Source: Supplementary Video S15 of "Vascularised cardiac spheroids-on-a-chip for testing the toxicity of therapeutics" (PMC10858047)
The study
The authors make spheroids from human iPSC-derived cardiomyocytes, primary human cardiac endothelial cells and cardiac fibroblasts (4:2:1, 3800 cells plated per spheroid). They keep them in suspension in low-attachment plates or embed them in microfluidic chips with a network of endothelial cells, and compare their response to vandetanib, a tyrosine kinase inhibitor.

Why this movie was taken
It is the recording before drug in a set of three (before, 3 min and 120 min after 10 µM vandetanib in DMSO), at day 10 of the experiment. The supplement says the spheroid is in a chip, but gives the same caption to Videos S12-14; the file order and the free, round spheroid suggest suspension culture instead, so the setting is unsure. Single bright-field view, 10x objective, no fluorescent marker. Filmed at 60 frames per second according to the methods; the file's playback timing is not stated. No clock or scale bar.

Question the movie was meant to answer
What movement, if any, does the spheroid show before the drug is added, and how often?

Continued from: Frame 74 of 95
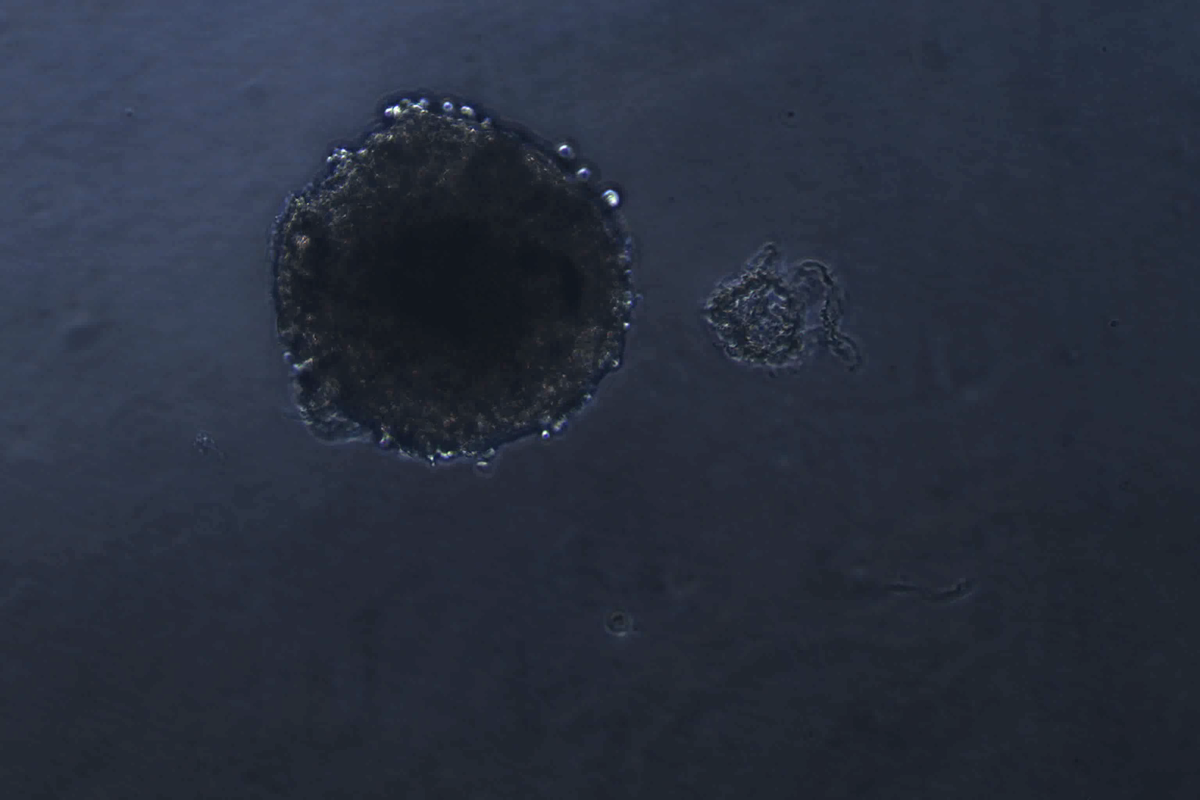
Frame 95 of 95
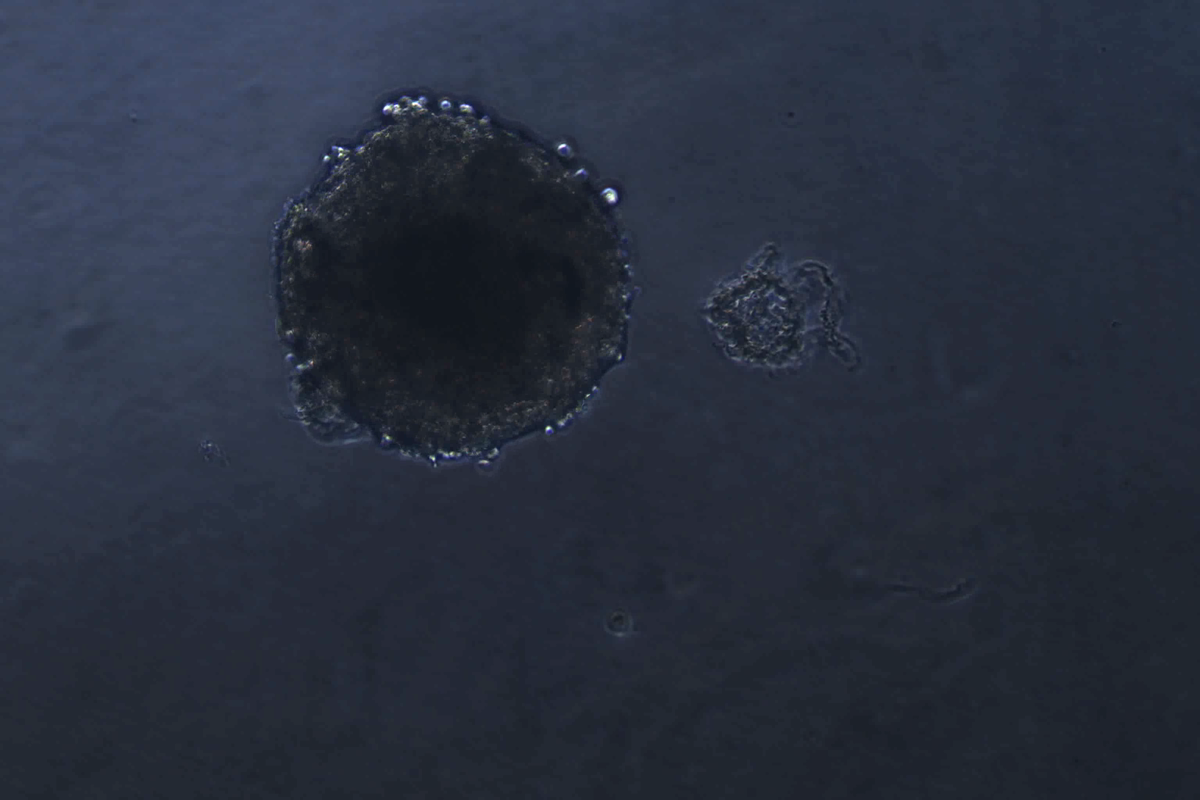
The cardiomyocytes finish the recording still beating in the same drug-free rhythm. Since the previous frame one twitch has ended, another has run its course, and a third is relaxing as the movie stops. In that last cycle the small rim cell stays dim and the facing rim is nearly still for about five frames. Within one frame that rim and the lower margin then slide, the opposite flank bulges outward and the cell brightens; the upper rim cells follow toward the clump a frame later, the same order as early in the movie. By the last frame the facing side has gone about two thirds of the way back and the cell is dimming. The brightening comes nine frames after the one before it, which supports a regular rhythm.

The long stillness is probably diastole and the brief excursion the calcium-triggered twitch, although rocking without clear even shrinkage leaves this short of proof. The resting tissue has also crept and turned slightly, by about 2% of its width on the lobed side since early in the movie, while the clump has barely moved. A firm anchor at the lobe is therefore unlikely.

The baseline is therefore repeated, lopsided motion, with no visible arrest or dissociation. About one beat per second, common in human iPSC-derived tissue, would need roughly 0.1 s between frames; the true rate remains unknown.

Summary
The cardiomyocytes beat spontaneously and move the whole spheroid. Membrane depolarisation, calcium release and cross-bridge cycling, coupled by gap junctions, are the known basis, but none is measured here. Frame 1 catches one excursion in progress. Ten more follow, starting near frames 9, 17, 27, 36, 46, 55, 64, 73, 83 and 92. In each, the margin facing the loose clump slides along the rim by about 3% of the spheroid's width for three or four frames, then settles back with a slow tail and stays nearly still for about five. The opposite flank bulges outward by about 1% as each twitch starts, then recoils. The abrupt start and slower return make the excursion the likely twitch and the stillness diastole. The body turns by about one degree and hardly shrinks in outline. Over the movie its resting position also creeps by about 2% of its width on the lobed side. Vandetanib is absent, and the tissue shows no arrest, lasting shape change or dissociation. Times are in frames because the true spacing is unknown.

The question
The movie answers this partly. Movement is clear: the spheroid twitches repeatedly before drug, with eleven excursions in 95 frames. Frames 8 and 10 show the two states, and the kymograph shows the whole series. The nearly still clump rules out stage motion. Onsets are 8 to 10 frames apart, about 9.2 on average, so the rhythm is regular to within about one frame. The rate is not settled. At 60 frames per second it would be about 6.5 beats per second, implausibly fast for this tissue: human cardiac microtissues of the same three cell types beat 54 times a minute (PMC4922542), and iPSC-cardiomyocyte and fibroblast spheroids about once or twice a second (PMC7033479). About one saved frame in four also repeats its predecessor, so saved frames do not match camera exposures one for one. About 0.1 s per frame would give roughly one beat per second, but that is an assumption, and sparse sampling could hide faster beats.

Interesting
First, every twitch follows the same order. The lower margin and lobed corner draw together by 2 to 3%, the facing margin slides, and the upper rim follows, usually a frame later. Frames 17 and 64 catch the lower pole moving while the upper rim is still at rest. This could reflect a consistent pacemaker site there, or stronger or less hindered muscle in that region. I am confident of the order but not of an electrical origin. Fast calcium or voltage imaging, with and without blebbistatin to block motion, would test it.

Second, the body rocks and the flank bulges out as the lower pole shortens. The bulge is probably passive, where cardiomyocytes are fewer or contract later. The lobe moves little in each beat but creeps over the movie, so a firm anchor there is unlikely. I am sure of the asymmetry, not its cause. Troponin and vimentin staining would show whether cardiomyocytes are unevenly distributed.

Third, the rounded rim cells stay attached through every beat, while small particles beside the spheroid drift slowly and the spheroid itself creeps. This suggests free liquid, and the spheroid looks like the one in the paper's suspension recording (Video S9), not the spheroid embedded among cells in its chip recording (Video S12). Suspension is therefore the likelier setting. The rim cells are probably held by adhesions; I am confident they stay attached, but not of their identity or health. Endothelial, fibroblast and viability labels would show whether they are dying or living outgrowth.

